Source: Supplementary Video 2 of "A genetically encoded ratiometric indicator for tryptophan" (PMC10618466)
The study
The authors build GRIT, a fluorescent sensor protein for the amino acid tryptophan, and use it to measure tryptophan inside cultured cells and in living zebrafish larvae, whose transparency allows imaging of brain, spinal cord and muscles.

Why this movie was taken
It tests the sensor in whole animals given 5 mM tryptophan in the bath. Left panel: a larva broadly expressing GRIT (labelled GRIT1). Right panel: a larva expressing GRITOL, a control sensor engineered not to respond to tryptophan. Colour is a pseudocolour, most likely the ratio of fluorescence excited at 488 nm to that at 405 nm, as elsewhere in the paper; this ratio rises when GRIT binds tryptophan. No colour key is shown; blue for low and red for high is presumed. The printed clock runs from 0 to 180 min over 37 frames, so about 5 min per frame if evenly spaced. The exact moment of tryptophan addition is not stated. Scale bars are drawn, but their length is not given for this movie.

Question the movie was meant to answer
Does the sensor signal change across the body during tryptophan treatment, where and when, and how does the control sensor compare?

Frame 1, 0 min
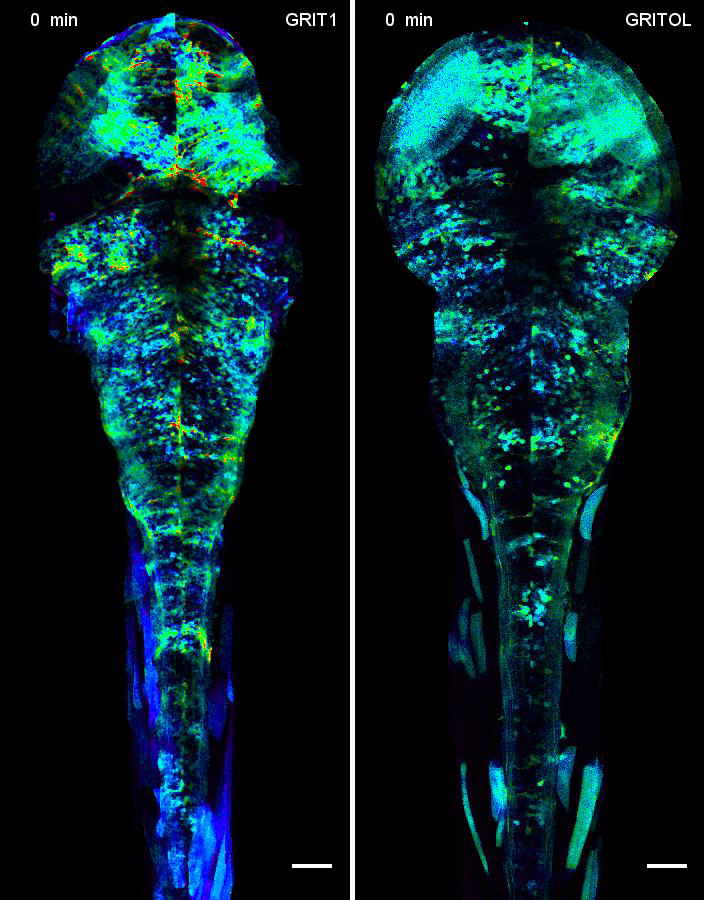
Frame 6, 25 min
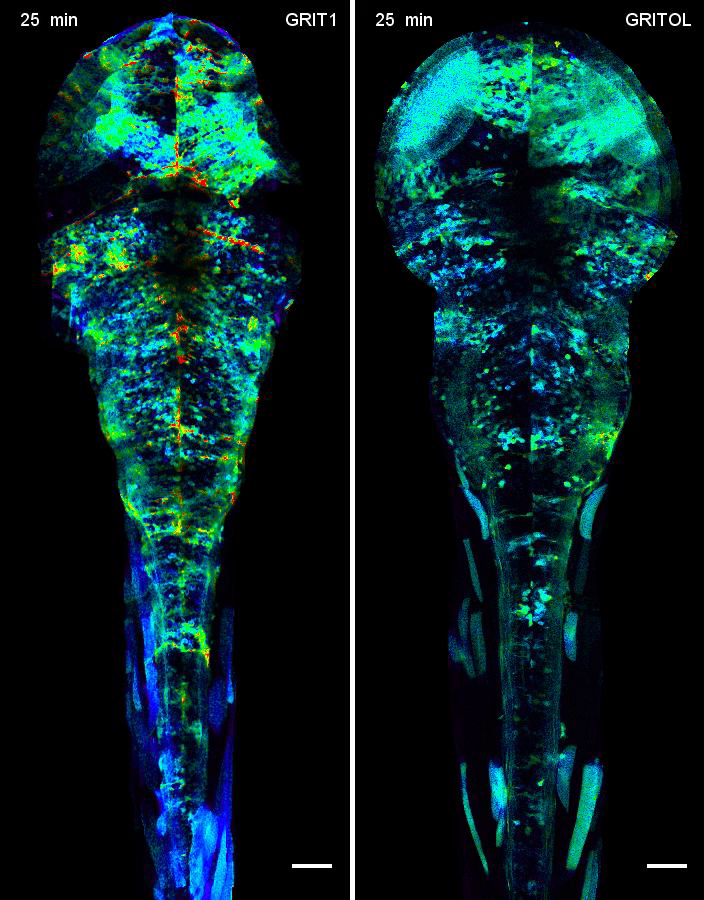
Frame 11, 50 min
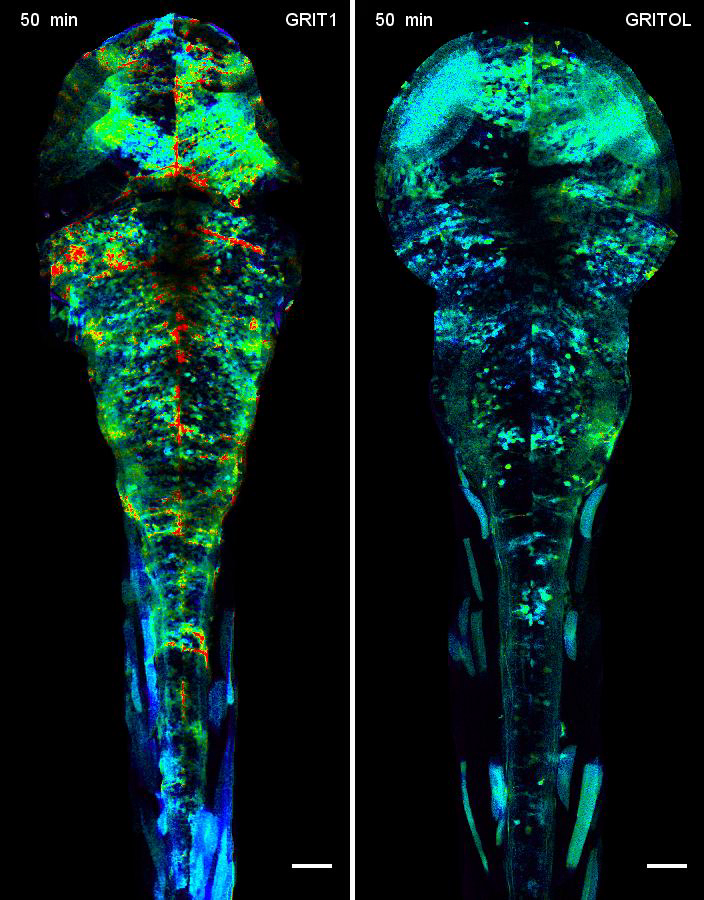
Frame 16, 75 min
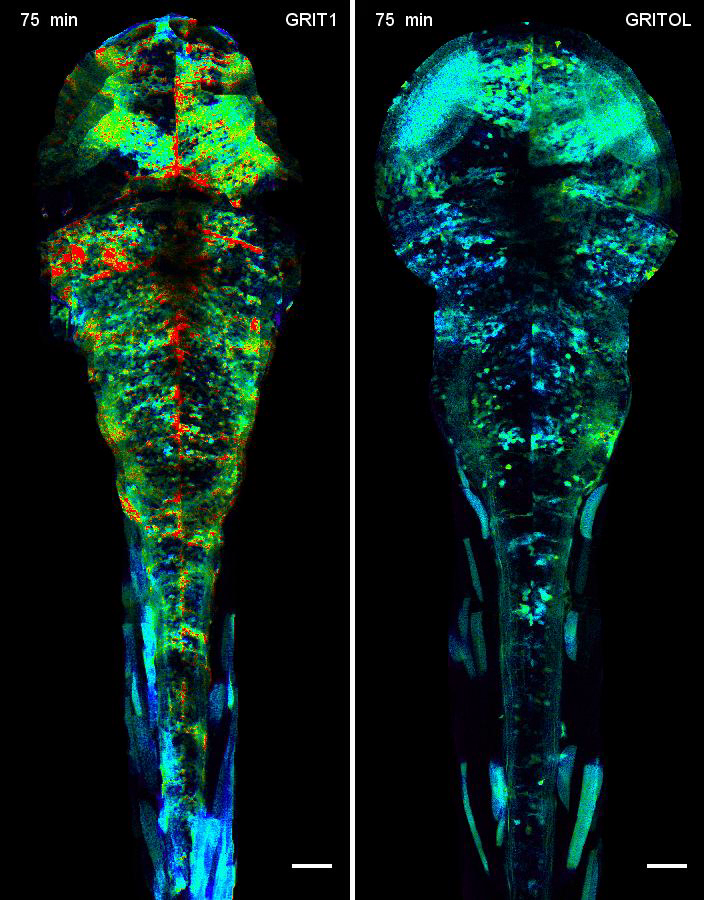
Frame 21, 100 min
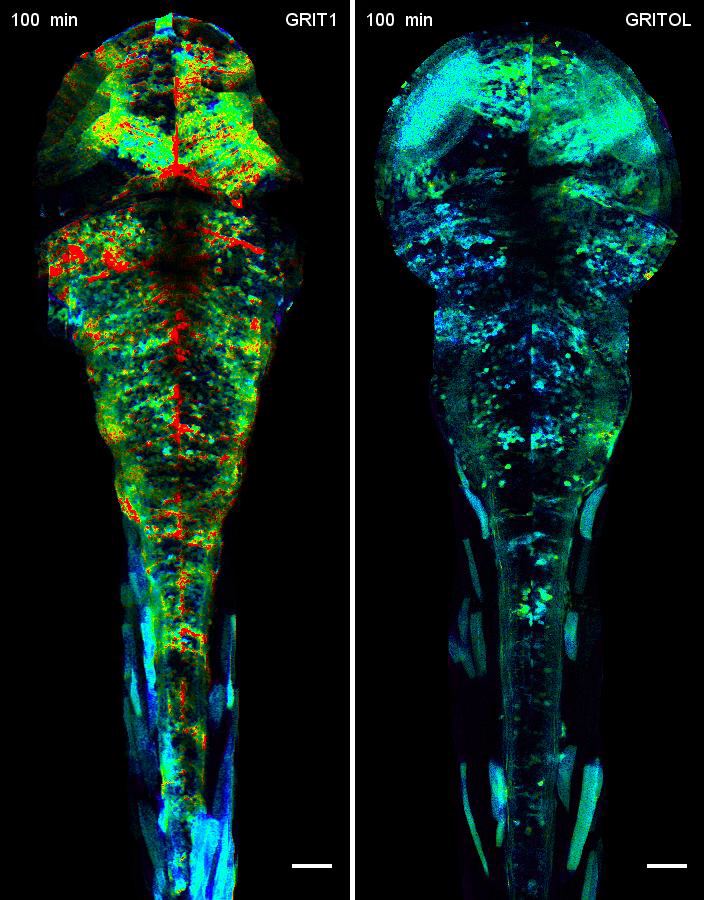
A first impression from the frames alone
Midbrain cells start to fill later than hindbrain, cord and muscle, and keep filling longer. Seen: hindbrain, cord and muscle begin to rise at about 15-20 min. Most midbrain cells begin only at about 35 min and still gain after the others level off, although many started at a similar ratio to hindbrain cells. Established: neutral amino acids enter brain cells through saturable carriers, and regional vessels mature at different rates in larvae. Inference: if hindbrain and muscle share an arrival time through body fluids, the midbrain delay is local. It could come from fewer perfused vessels, less transporter, or early diversion into protein or serotonin. Slower sensor binding would not explain it, because the same protein is used throughout. The delay is one larva's result, and differences in expression or depth could shift apparent onset.

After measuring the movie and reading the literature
Front of fish brain takes up tryptophan late
In one paralysed zebrafish larva bathed in tryptophan, most sampled patches of the front brain began to respond about 15 minutes later than patches just behind a dark band taken to be the midbrain-hindbrain border, even when patches with the same starting signal were compared.

What could not be tested comes first: this is one larva in one mounting, without a vessel marker, depth information or a second tryptophan time-lapse. The delay is seen; its cause is not.

Tryptophan must pass from bath to blood, then from blood or ventricular fluid into brain cells. If all regions were supplied alike, tissue with the same sensor and starting level should begin to fill together. Here it does not. Ahead of a dark band that I take to be the midbrain-hindbrain border, 605 of 746 matched patches began after 30 min, against 72 of 298 in the cerebellar block and 168 of 774 in the hindbrain. Patches are neighbours, so blocks are the safer count: 35 of 37 rostral blocks were late, 3 of 23 cerebellar and 2 of 40 hindbrain. The onset difference is about 15 min against cerebellum and 18 against hindbrain. Timing patches from the same starting colour to the same later colour gives the same order, so the colour scale does not produce it. GRITOL shows no such rise. The front also keeps gaining after the hindbrain has peaked.

The first reader needs three corrections. The late region is all visible brain ahead of the band, the cord is intermediate, and muscle is early only relative to its own small rise. It is a majority effect: 81 of 746 rostral patches started before 25 min.

The strongest technical worry is that the image is stitched and brightness flicker is least shared at the band itself. A tile shifted in time is excluded, because jitter and flicker match best at zero lag. A difference in imaging depth is not excluded. My decoded amplitudes also failed to match the three published brain cells, whose only rostral member shows no delay; I therefore rely on order and not on concentration.

A local limit on supply or entry is the best guess, about 55%. Barrier leak predicts the wrong order. A fourth-ventricle choroid plexus route has published support for its parts, but lateral patches do not follow a ventricle-outward wave. Perfusion, transporter amount, metabolism and mounting are untested.

The nearest paper is the source itself, which pools the brain (Fig. S4g). What is left as new is the division within the brain. Splitting the four S4g fish at the border would test it.

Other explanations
1. Less perfusion or less endothelial LAT1 rostrally (a form of the best explanation, about 25%). Fits a region-wide delay; no vessel or transporter data. Immature barrier leak is disfavoured: hindbrain seals at 4 dpf, midbrain at 5 dpf, so at 6 dpf leak would be equal or favour the midbrain.

2. Early diversion into protein, serotonin or kynurenine, about 10%. Must act across nearly all rostral blocks (35 of 37 late) and then saturate; untested.

3. External geometry (agarose thickness, skin exposure), about 15%. A sharp step argues against it; one mounting cannot exclude it.

4. Depth, focus or a tile edge at the band, about 15%. Against my reading: the images are stitched, and shared brightness flicker between neighbouring strips dips to 0.30-0.34 at y 200-220, exactly where onset steps, though few bright pixels lie there and it also dips to about 0.42 at y 120 and 560. A time-shifted tile is rejected: rostral and caudal sideways jitter matches best at zero lag (0.86 cerebellar, 0.80 hindbrain), as does brightness flicker (0.73, 0.89); lag-4 values are 0.22-0.46. The earlier ratio version was ambiguous for the cerebellum (0.72 at lag 0, 0.68 at lag 4). Rostral and hindbrain vertical jitter do not match at any lag.

5. Colour map, start ratio, saturation: rejected, under 3%.

6. Sensor drift: GRITOL falls slightly less rostrally, the wrong direction for a rostral delay, under 3%.

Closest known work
Nearest: PMC10618466 (source, opened). Same larva, sensor and treatment; reports whole brain against muscle. Left as new: the split within the brain, one larva only.

PMC6726461 (opened by passages): hindbrain barrier functional at 4 dpf, midbrain at 5 dpf. Same regional contrast; tracer leak instead of amino acid uptake, and not predicting a slow midbrain at 6 dpf.

PMC4915066 (opened by passages): CSF moves from diencephalic to rhombencephalic ventricle with minimal return. Same border; protein tracer at 27-54 hpf.

PMC7840183 (opened by passages): fenestrated-type hindbrain choroid plexus vessels; no uptake measured.

PMC8786916 and PMC5859092: seen only as search openings; no regional uptake order there.

Ten searches of openings found no regional time course of tryptophan or another amino acid in larval fish brain; work outside the open collection was not searched.

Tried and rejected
Rejected as causes: start ratio, brightness, side, near-red saturation, dR/R0 scaling; colour-map nonlinearity; GRITOL drift; a time-shifted tile; barrier immaturity (by published order).

Results against my reading: (a) flicker correlation dips at the band, so an edge in depth or tiling there remains possible; (b) 81 of 746 rostral patches start before 25 min, and 168 of 774 hindbrain patches after 30 min, so it is a majority effect; (c) the published B1 trace shows no delay, and my windows at B1-B3 did not reproduce the published traces: B2 and B3 rose about 0.8-1.0 against published peaks of about 0.6 and 0.45, and B1 varied widely with position. My placements are approximate, but absolute decoded amplitudes should not be trusted; (d) decoded baselines of about 1.0 brain and 0.55-0.6 muscle are below the group values in Fig. 1j (about 1.5 and 1.1); (e) muscle earliness depends on scaling; (f) S4g shows no brain lag behind muscle after pooling.

